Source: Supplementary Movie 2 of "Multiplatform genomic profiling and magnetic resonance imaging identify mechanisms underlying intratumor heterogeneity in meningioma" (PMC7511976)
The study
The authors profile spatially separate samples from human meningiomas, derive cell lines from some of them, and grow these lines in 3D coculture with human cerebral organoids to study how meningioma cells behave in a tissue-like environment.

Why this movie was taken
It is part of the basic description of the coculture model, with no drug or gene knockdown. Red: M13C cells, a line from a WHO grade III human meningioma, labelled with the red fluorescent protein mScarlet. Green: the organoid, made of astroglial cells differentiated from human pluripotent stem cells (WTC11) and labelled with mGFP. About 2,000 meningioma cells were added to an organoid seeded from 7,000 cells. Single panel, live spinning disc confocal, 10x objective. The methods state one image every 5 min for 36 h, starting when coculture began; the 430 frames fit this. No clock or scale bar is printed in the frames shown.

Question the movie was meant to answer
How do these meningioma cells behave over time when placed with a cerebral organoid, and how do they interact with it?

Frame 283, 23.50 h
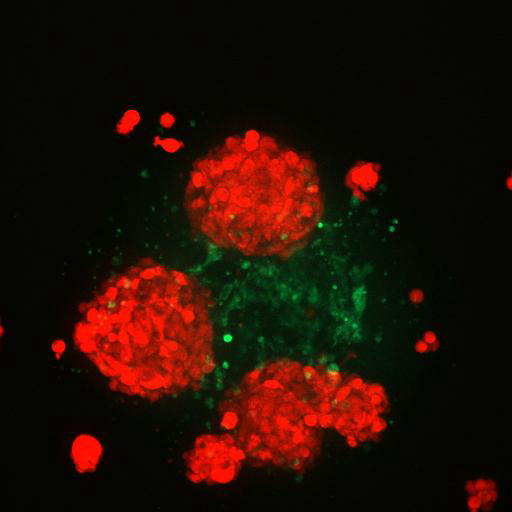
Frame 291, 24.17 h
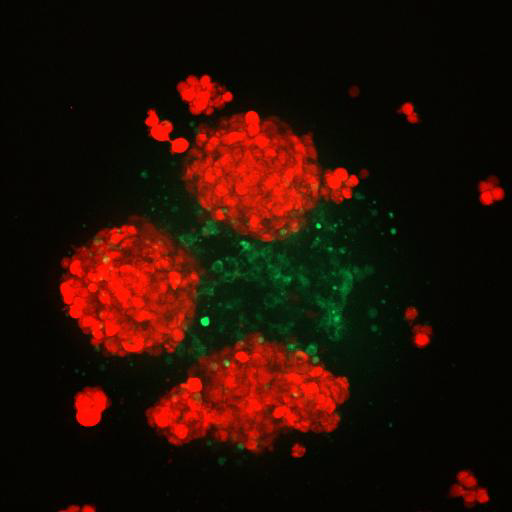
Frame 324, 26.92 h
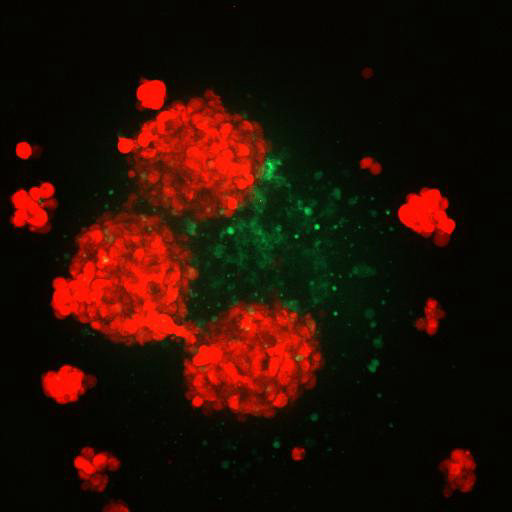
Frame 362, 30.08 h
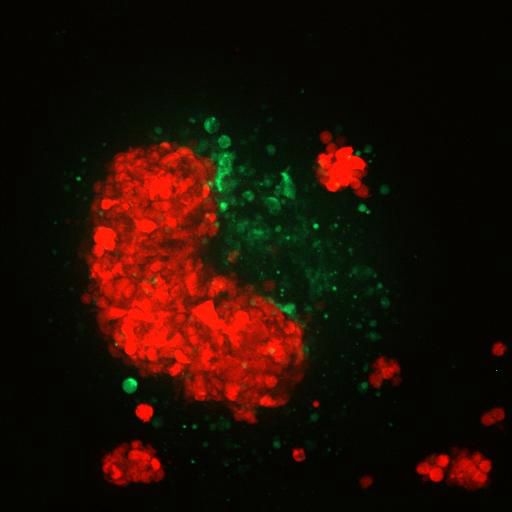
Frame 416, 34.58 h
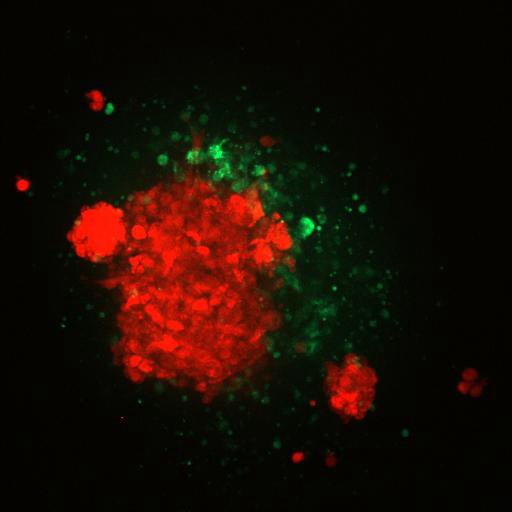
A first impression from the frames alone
M13C cells appear to gain protrusive behaviour late, after a day of rounded, cohesive behaviour. Seen: for about 23 h free cells are almost all smooth spheres. One cell then becomes a spindle and switches the end from which it protrudes. Another tapers out of the crescent, detaches and alternates between round and spindle. From about 34 h, long and partly forked processes leave the mass, one where little mGFP is visible. Inference: fusion is not required, because the first case precedes it. Time in culture, recovery from dissociation, matrix or glial debris laid on the well, or rising tissue tension could each license protrusion. The temporal order (cohere, compact, then emit single cells) is a testable route to invasion in a grade III line. One movie cannot show that it is a true state change.

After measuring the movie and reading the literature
A few tumour cells grow processes late
In one film of malignant meningioma cells beside a glial organoid, cells stay mostly round for about a day and then three free cells change shape repeatedly and a few long processes leave the main mass; one brief reach is already seen at 17 h, and the film cannot show why it happens or that it is invasion.

What cannot be tested comes first. There is one M13C film, with no actin marker, matrix label, glia-free control or adhesion block. Cause and mechanism are therefore inference, and the late timing rests on few cells scored by eye.

The events are real. Three free M13C cells change shape repeatedly after frame 277. One goes from round to spindle at about 23 h, rounds, and later joins a doublet after a thin thread appears between them. One tapers out of the crescent at about 30.5 h, detaches, passes through spindle, compact, three-pointed and spindle forms, and is absorbed by a small cluster. A dimmer third cell switches on the glial side; its end is unresolved. From about 34 h, long processes leave the final body at three sites.

Against these stand one process at 17 h and one brief tip at 3.75 h. Among elongated candidates, 0 of 62 before frame 277 and 3 of 11 after (two cells) were convincing spindles, but the raw automated counts show no clean step. Conspicuous protrusion is thus mostly late, not absent early.

Gain of a new ability is not shown. The paper's Fig. 5a shows M13C spindle-shaped in 2D, and the cells were dissociated with Accutase before plating. My leading explanation, about 50%, is that an existing ability returns when a cell finds a hold. Several results count against it. Early M13C cells on glia stay round. Events 1, 2 and the flank process have little visible glia around them (green 6-11, corners 4-5), unlike event 3 (20-26) and the 17 h reach (42). The grade I M10G film has tapered cells by about 2 h and a free spindle later, so spindle shape is not confined to the grade III line; but all four M10G positions measured lie over glia (31-66), so they are not a like-for-like match. A true late change remains possible, about 18%; unlabelled matrix or glial products about 20%.

Invasion is not shown: the two cells with a resolved end both joined other M13C cells.

Figs 5 and 6 and the passages read do not report single-cell protrusion or its timing; Fig. 6e plots red intensity, not shape. The nearest paper opened shows round and elongated glioblastoma cells leaving tumoroids in organoids. What is left as new is a meningioma example with a suggestive order, in one film.

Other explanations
(a) A true late change in M13C state after compaction, about 18%. For: 3 late free shape-changers and 3 late process sites against 1 process and 1 tip before; early cells on glia stay round. Against: 17 h reach, spindle shape in 2D, automated counts without a step, one film.
(b) Licensing by secreted matrix or glial breakdown products, about 20%. For: event 3 and glial-side processes lie among green remnants (20-26), the 17 h reach at 42; unlabelled matrix could explain events 1, 2 and the flank. Against: little visible mGFP at events 1, 2 and the flank (6-11); no matrix label.
(c) Passive stretching by drifting masses, about 4%. Against: event 2 keeps changing after release; the flank process re-extends. It may explain part of the M10G bridge at frames 56-76.
(d) Sampling artefact creating the apparent lateness, about 8%: early cells are crowded, saturated and overlapping, scoring was not blind, and more of the late surface is large masses. The shapes themselves are real.

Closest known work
Nearest: PMC11887666 (opened at passages): glioblastoma tumoroids fused to cerebral organoids, 90 h time-lapse, with single amoeboid and mesenchymal cells and long protrusions. Same: round and elongated tumour cells leaving a mass beside an organoid. Differs: glioblastoma, preformed tumoroids, infiltration shown. Left as new here: only the meningioma case and its apparent order (reaggregate, compact, then a few late processes), in one film.
PMC8074759 (opened at passages): floating A549 cells use exploratory protrusions to cluster. Same: a cell's thread precedes joining (event 1). Differs: cell type, scale, early timing.
PMC13126591 (opened at passages): meningioma spheroid invasion in matrix, reduced by mebendazole; no protrusion timing found in the passages read.
PMC10795458 (opened at passages): meningioma organoids invade collagen/Matrigel at 3-7 days; no single-cell time-lapse found in the passages read.
Openings only, not opened: PMC10416804 and PMC3938721, on switching invasion modes and single-cell egress from spheroids; PMC8983651, Accutase can compromise some surface proteins.

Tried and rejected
Thin-residue detection: dominated by faint cells, glial bleed-through and borders, not used. Aspect-ratio counts at several thresholds: dominated by doublets and cut cells, no clean step. A strict no-protrusion period before 23 h: rejected by frames 203-206. My own first claim that M10G shows the same thing: narrowed, because its measured cases lie over glia and the free one later looks thin and broken up from about frame 270, possibly degenerating. My claim that visible glia or debris gives the hold: not supported for events 1, 2 and the flank. Passive stretching of event 2: rejected. Streak at 429: discarded.

